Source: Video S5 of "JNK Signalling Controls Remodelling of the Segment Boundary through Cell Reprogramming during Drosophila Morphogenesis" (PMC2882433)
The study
The authors film living Drosophila embryos during dorsal closure, when the two lateral leading edges of the epidermis stretch and are sutured at the dorsal midline. They track single cells at segment boundaries and test what JNK signalling does there.

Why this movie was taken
It is a JNK gain-of-function case. The JNK kinase kinase Hep (hemipterous) is overexpressed with ptc-gal4, in the anterior compartment of each segment. βCatenin-GFP (white) outlines cells. The caption also lists RFP (green), but the two frames checked show only a greyscale signal plus drawn colours. Left: wide view with a red box. Top right: enlargement of the box. Bottom right: the same enlargement with hand-coloured cells: yellow, putative mixer cells (the authors' name for a particular leading-edge cell at the segment boundary); green, putative anterior cells; grey, cells the legend calls intercalating. The drawn white line is not explained. Confocal projections; the methods give 5 min between stacks for videos generally. No clock is printed; the caption gives 10 µm scale bars, but none is visible in the frames checked.

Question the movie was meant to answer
How do cells at the leading edge near a segment boundary behave during closure when Hep is overexpressed in the anterior compartment?

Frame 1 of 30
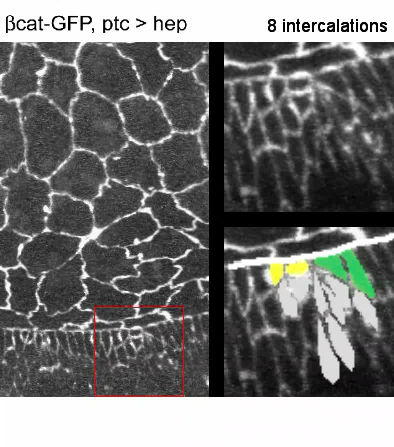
Dorsal closure draws two epidermal sheets over the amnioserosa, the temporary tissue covering the embryo's back. Known forces include amnioserosa contraction and tension in an actomyosin cable along the epidermal leading edge, with zippering where the sheets meet. JNK signalling normally supports leading-edge differentiation, including dpp expression. Hep is the kinase that directly activates JNK, so driving it with ptc-gal4 should raise JNK activity in anterior-compartment cells. The test is whether this alters which cells join the edge at a segment boundary.

βCatenin-GFP marks adherens junctions, so it shows cell shapes and neighbours but does not report JNK activity. Closure is still incomplete: broad, polygonal amnioserosa cells fill most of the view, and those bordering the epidermis lie flattened along it. The epidermal front is continuous and nearly straight, which fits a tensioned margin. Many of its cells are narrow and already elongated dorsoventrally, but near the boundary some are short and irregular.

Two putative mixer cells and two putative anterior cells touch the front. The cells tracked as intercalating lie mostly ventral to them, in deeper rows, with tapered tips between neighbours. Their insertion into the edge is the authors' annotation, including the stated total of eight; one frame cannot show it.

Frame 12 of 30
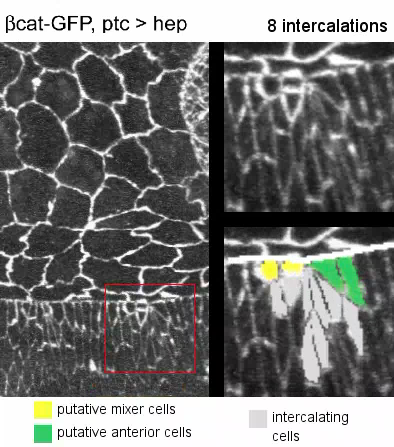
The epidermis is now advancing over the amnioserosa, while the cells tracked as intercalating still wait mostly beneath the edge. The front has moved dorsally toward amnioserosa junctions that shifted far less, and the amnioserosa cells between have flattened along it. That fits ventral-side amnioserosa shrinking as the epidermis stretches, though which tissue supplies the force cannot be read here. The movie opens on a held image, repeated unchanged until this frame, so the change seen here is a single step and frame number gives no reliable speed.

At the boundary, both putative mixer cells and both anterior cells keep their contact with the front. One mixer cell has become rounder and the other flatter. Their βCatenin-GFP outlines look stronger, but junctions across the epidermis brightened by a similar proportion, so this is more likely focus or image brightness than junction concentration in these two cells. Behind them, the deepest tracked pair has swung upright, and narrow cell tips converge on the gap between mixer and anterior cells. This is probably preparation for insertion, perhaps by junction remodelling, but no tracked cell has clearly gained a broad stretch of edge yet.

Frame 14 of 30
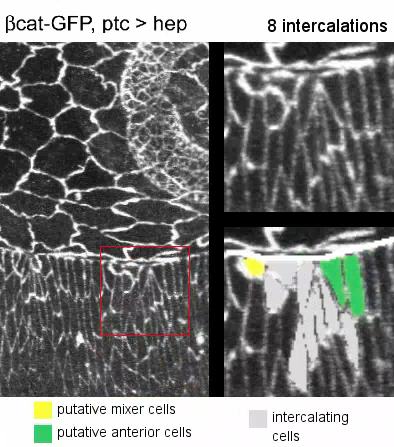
The tracked cells now appear to be joining the leading edge. In the earlier frame they reached it only as narrow tips between the mixer and anterior cells; now several hold a contiguous stretch of front, and the remaining marked mixer cell and the anterior cells sit farther apart. Widening suggests material being added to the edge, probably as junctions between the original edge cells are remodelled. Deeper tracked cells still taper upward, so recruitment is incomplete.

The second mixer cell first shrank to a small, βCatenin-rich ring, then lost its mark. It may have constricted and left the edge, but the authors' marking may also have changed, so some of the apparent gain could be relabelling.

The anterior cells have become more upright as the epidermis advances, and amnioserosa cells near the front look flatter. The small-celled tissue entering the amnioserosa field is probably underlying gut brought into view, not new epidermis.

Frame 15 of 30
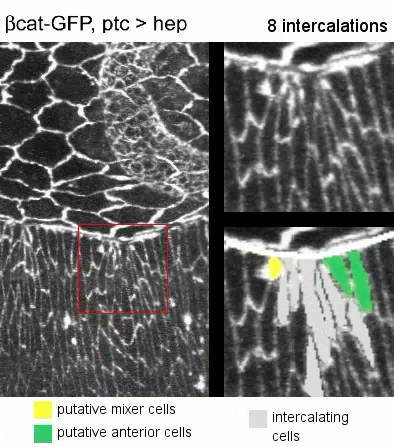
The recruited cells are now being squeezed into narrow columns at the leading edge. Beside the mixer cell, the broad, irregular tracked cell and the one tucked behind it have become two slender cells side by side, so the deeper one appears to have gained the front. This probably combines junction remodelling with dorsoventral elongation. More tracked cells still taper behind them, fanning toward a short stretch of edge.

That stretch is shorter than before: the mixer cell lies nearer the anterior cells. My earlier widening was therefore not steady growth; cells can enter while the edge locally contracts. The front also bows ventrally here, near an amnioserosa junction, while its flanks sit further dorsal. Local cable contraction or lagging, crowded cells could explain this, but βCatenin-GFP cannot measure tension.

The mixer cell has narrowed beside a compact βCatenin-rich patch, consistent with apical constriction. Another fan of converging cells along the front hints at similar behaviour elsewhere, perhaps at a neighbouring boundary.

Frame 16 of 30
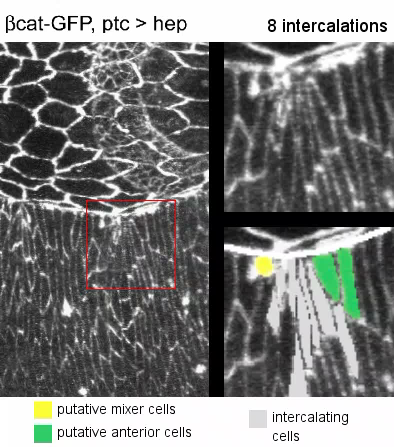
The epidermis has moved up dorsally, while the recruited cells stay crowded at the boundary, packing into narrower columns. The broad tracked cell at the front has thinned, and beside it slivers that previously tapered just beneath the edge now seem to reach it separately. The mixer-to-anterior spacing has hardly changed and the anterior cells keep their edge width, so the newcomers are probably sharing existing edge by slimming. The deepest tracked cell and the one under the anterior cells remain behind.

The tracked tips nearest the mixer cell have pinched under a βCatenin-rich spot where the amnioserosa junction meets the front. That junction has shortened and its branches now splay along the edge as the bordering amnioserosa cells flatten. The ventral bow persists there as a notch, so it was not a brief fluctuation; local contraction and crowding remain possible.

The marked mixer cell is round again, so its earlier narrowing was not steady apical constriction.

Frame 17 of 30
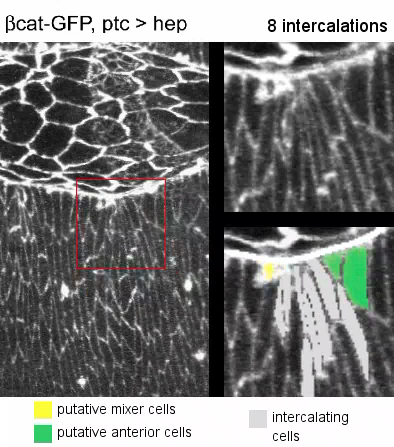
The epidermis has advanced again, and edge is now being redistributed between the recruits and the marked cells on both sides of them. The anterior cell nearest the recruits has shrunk to a short wedge with somewhat less front, while its neighbour has nearly doubled in width. Beside the wedge, a tracked cell that had a pointed tip now seems to hold a wider share of edge, and the tracked cell beneath has its tip higher, under the retreating wedge. The stretch between mixer and anterior cells has widened by almost a third, yet the distance from the mixer cell's far side to the anterior cells is nearly unchanged. The recruits therefore seem to take up front that the narrowing mixer cell gives up. Junction remodelling probably drives this, although a shift in the drawn outlines could mimic part of it.

The mixer cell has narrowed inside a thicker βCatenin-rich cluster, so its apex may fluctuate rather than constrict steadily.

The sharp notch has eased into a broader ventral bow. The amnioserosa vertex that met the front now lies apart from it, with a thin cell profile between, so local pulling at that contact may have relaxed. More broadly, the amnioserosa has narrowed, and flattened cells along its far side have come into view.

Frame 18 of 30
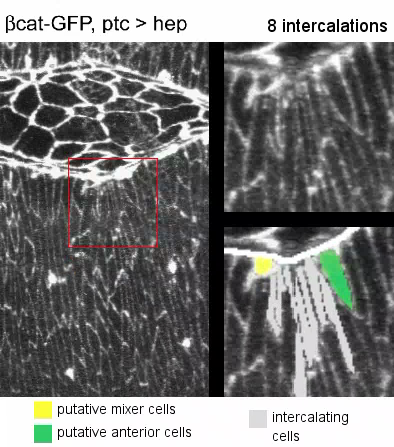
The two epidermal sheets are closing on a shrinking amnioserosa, while the recruits still crowd one short stretch of edge. The opposite epidermis is now in view, and the exposed amnioserosa between the fronts is clearly narrower, with flattened cells along both margins. Amnioserosa contraction and edge tension probably both contribute, although part of the far side's appearance could come from embryo rotation or focus.

Only one anterior cell remains marked. Its position and deep tip match the broader cell from before, now slimmer at the edge, so the small wedge probably lost its front contact as recruits closed up to its neighbour; unmarking is the alternative. The tracked group keeps a similar share of edge, and its deepest cells still trail ventrally.

The front now bends sharply at the recruits, so its earlier easing did not last. Crowding or local contraction could cause this. The mixer cell is rounder again, supporting fluctuation rather than steady constriction.

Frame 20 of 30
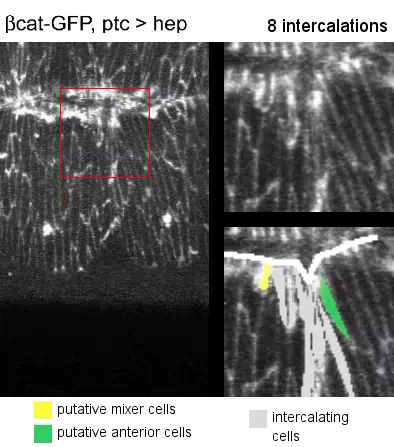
The two epidermal sheets have nearly met, and the recruits are being carried into the seam as a tight wedge. The fronts first converged at one end while distinct amnioserosa cells remained between them; now only a narrow, disordered βCatenin-rich strip separates much of the margins. This fits zippering combined with amnioserosa contraction, with remaining amnioserosa cells probably folding inward. The abrupt final step and displaced field suggest a gap in the sequence, so speed cannot be inferred.

At the boundary, the front has sharpened into a deep ventral notch. Tracked cells converge there beside a bright junctional cluster, their deeper bodies still trailing ventrally. Crowding, local contraction or delayed advance could produce it. The last marked anterior cell has slimmed to a sliver whose tapered tip lies along the notch, so it seems to be giving up front. The mixer cell is again narrow. No additional recruit clearly enters; packing and sealing now dominate, although blurred junctions make edge contacts uncertain.

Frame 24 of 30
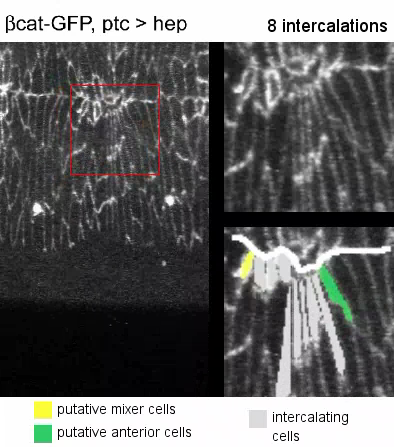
The two epidermal sheets have now met, and the recruits are spreading out along the seam. The disordered strip between the sheets gave way first, leaving a thin, nearly straight βCatenin-rich line on either side of the boundary, which fits opposing cells forming new adherens junctions. The remaining amnioserosa has probably gone beneath the epidermis.

At the boundary, the deep notch opened into a broad dip. Tracked tips that had converged there now fan out side by side, and the mixer-to-anterior distance has grown gradually. This suggests that deeper recruits have gained or widened edge contact, roughly consistent with the authors' eight. The recruits beside the mixer cell have become shorter and broader, possibly as dorsoventral stretch relaxes or their bodies tilt out of view.

The seam stays kinked around a rosette-like ring of small profiles, perhaps crowded cells from the opposite flank or trapped amnioserosa. The anterior cell still reaches the front, so its apparent retreat in my last note was not lasting.

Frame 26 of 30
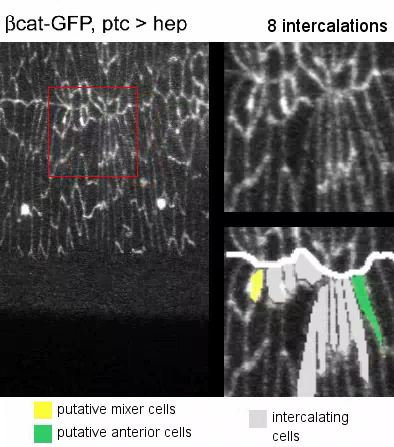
After closure, the boundary is relaxing and the recruits are widening their hold on the seam, with no clear new insertion. At first the fan of deep recruits stayed pinched at a sharp ventral point; then the point opened into a broad basin and their tips spread side by side. The mixer-to-anterior distance grew mostly in that second step, while bright landmarks deeper in the flank barely separated, so the widening is local rather than overall stretch. The recruit between the short cells and the fan broadened into a wedge beneath a dorsal peak in the seam, and the anterior cell now meets it with a wider end. Release of cable tension and crowding after fusion probably allows these apices to expand.

The rosette has opened into larger βCatenin-outlined profiles continuous with the opposite epidermis, which favours crowded opposing cells over trapped amnioserosa, although clearer focus may contribute. The seam beyond the anterior cell has changed from straight to scalloped, also consistent with lower tension. The fan still trails ventrally, so cell packing remains uneven.

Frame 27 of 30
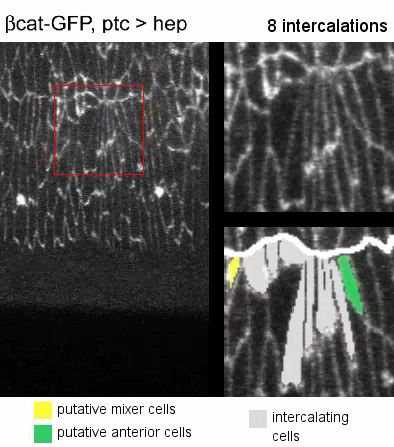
Now sealed, the boundary is rounding up and shortening, and no new recruit clearly enters. The three short recruits near the mixer cell have swelled into a dorsal dome where the seam had a flat stretch and a sharp peak, and the one beside the mixer is visibly broader and rounder. Next to them, the fan's basin has become shallower, while the mixer-to-anterior distance grows only slightly. The anterior cell has become shorter and stouter, and the flank's bright landmarks lie closer to the seam, so dorsoventral stretch is probably easing, though embryo tilt could contribute.

Opposite, the small crowded profiles have largely given way to elongated cells meeting the seam, suggesting the two flanks are settling into register. Part of the dome could come from redrawing, because a βCatenin-lined loop lay just above the earlier traced seam. The mixer cell is cut off by the edge of the enlarged view, so its smaller outline here says nothing about its shape.

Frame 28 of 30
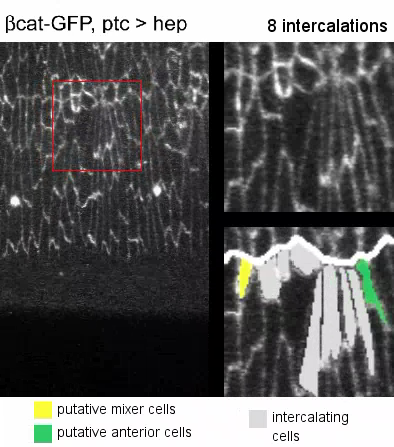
The sealed boundary keeps settling by reshaping its cells, with no clear new insertion. The three short recruits have changed shares: the one beside the mixer cell has narrowed, so its rounding in my last note was not lasting, while the one nearest the fan has swelled into a broad polygon beneath a single dorsal peak in the seam. βCatenin-GFP now draws a bright U around the middle recruit where there was a compact patch, probably a small, junction-rich apex, though better focus could contribute.

The fan meets the seam side by side along a flatter stretch, and the mixer-to-anterior distance grows only slightly. Which fan cells look broad or thin has switched, so some boundaries may have been redrawn. The anterior cell again has a long ventral tail beneath a rounded dorsal end, weakening my reading of eased dorsoventral stretch. The seam now undulates cell by cell, consistent with weaker cable tension and continuing adjustment of contacts with the opposite flank.

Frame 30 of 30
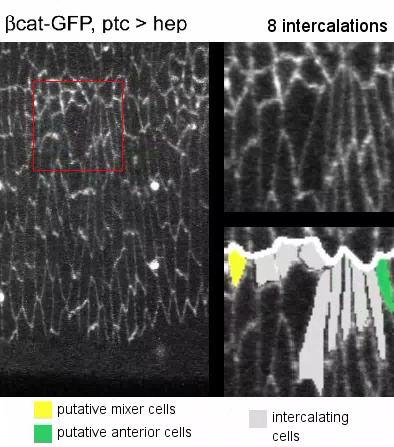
The fused boundary is still spreading, and its recruits are gaining room at the seam without any clear new insertion. The mixer-to-anterior distance grew slightly at first, while bright landmarks in the flank kept their separation, so that first widening looks local. It grew markedly in the last step, but there a much deeper strip of flank also comes into view and one landmark reaches the edge of the field. Embryo rotation, refocusing or a break in sampling could therefore exaggerate the final widening, and how much of it is local cannot be judged. The middle short recruit expanded most: its bright βCatenin-GFP U opened into a triangle, then into ordinary polygonal outlines, supporting a compact apex that relaxed. The mixer cell also broadened at the seam.

The single dorsal peak became a plateau over two short recruits, and the fan's flat stretch rose into a new peak, so that flattening was not lasting. Contacts with the opposite flank are probably still adjusting, though changed tilt could contribute.

Three short recruits and five fan cells now meet the traced seam, matching the authors' eight. In the authors' wild-type movie two tracked cells enter at one boundary, so this fits extensive recruitment under Hep overexpression, but this movie alone cannot show that JNK caused it.

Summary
Dorsal closure seals the embryo's back as the epidermis stretches over a shrinking amnioserosa. Known drivers are amnioserosa contraction, a leading-edge actomyosin cable and zippering; this movie shows shapes and junctions, not forces.

In frame 1 the putative mixer and anterior cells hold the edge, with most tracked cells deeper. By frame 12 the epidermis has advanced and narrow tips converge between mixer and anterior cells. Recruits appear to gain front in frames 14-17, mostly by packing into thin columns and partly by taking front from narrowing edge cells, while one mixer cell (by frame 14) and one anterior cell (by frame 18) lose their marks. A ventral bend accompanies this crowding (frames 15-20). The amnioserosa narrows markedly by frame 18, the fronts nearly meet by frame 20, and a thin seam runs on both sides of the boundary from frame 21. From frames 24 to 30 the recruits spread along it.

Frames 1-11 are one held image, so the movie contains 20 distinct time points. At 5 min per stack these would span about 1.6 h, but apparent breaks before frame 20 and before frame 30 make durations unreliable.

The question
With Hep overexpressed, cells from deeper rows join the edge between the mixer and anterior cells, first as slender wedges and later with broader seam contacts. The original edge cells are rearranged, and the two marked cells that disappear may have left the edge or been unmarked.

The movie answers this partly. Frames 1 and 12 show the starting order, frames 14-17 the apparent entry, and frames 24-30 the outcome: three short recruits and five fan cells, matching the stated eight. The authors' companion movies give the comparison: at a wild-type boundary one mixer cell is joined by two tracked recruits, and with dominant-negative JNK (Bsk) in the anterior compartment the tracked cells stay behind the edge. Recruitment here is therefore higher than in that wild-type example, which fits JNK promoting entry. Each case is a single tracked boundary without a JNK readout, and blurred junctions and hand-drawn outlines leave individual entries uncertain, so the movie does not prove the cause.

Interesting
1. The front bends ventrally where recruits enter (frames 15-20). The wild-type companion also bends gently at its boundary, so part of the bow may be the ordinary curve of the closing front; the sharp notch in frame 20 goes beyond that. The cable may contract locally or be interrupted there, or crowded cells may lag. The notch is clear; its cause is unknown. Myosin imaging and laser cuts at the bend and its flanks, with controls, would test this.

2. The marked mixer cell alternates between round and narrow (frames 15-20), within or beside βCatenin-rich junctions. When it narrows in frame 17, the recruits' share of edge grows by about the same amount. Its apex may pulse, helping remodel junctions for entry. Confidence is low to moderate, because focus and redrawing contribute. Faster imaging of myosin and membrane could link pulses to insertions.

3. Recruits form two shape groups after fusion: short polygons near the mixer cell and a long fan near the anterior cell (frames 26-30). In the wild-type companion the mixer cell is short while both recruits are long, so the short recruits here may be mixer-like; the groups could also differ in origin or tension. The difference is fairly clear, though tilt may exaggerate it; its meaning is speculative. Engrailed or ptc-domain labelling, a JNK reporter and lineage tracing would test it.

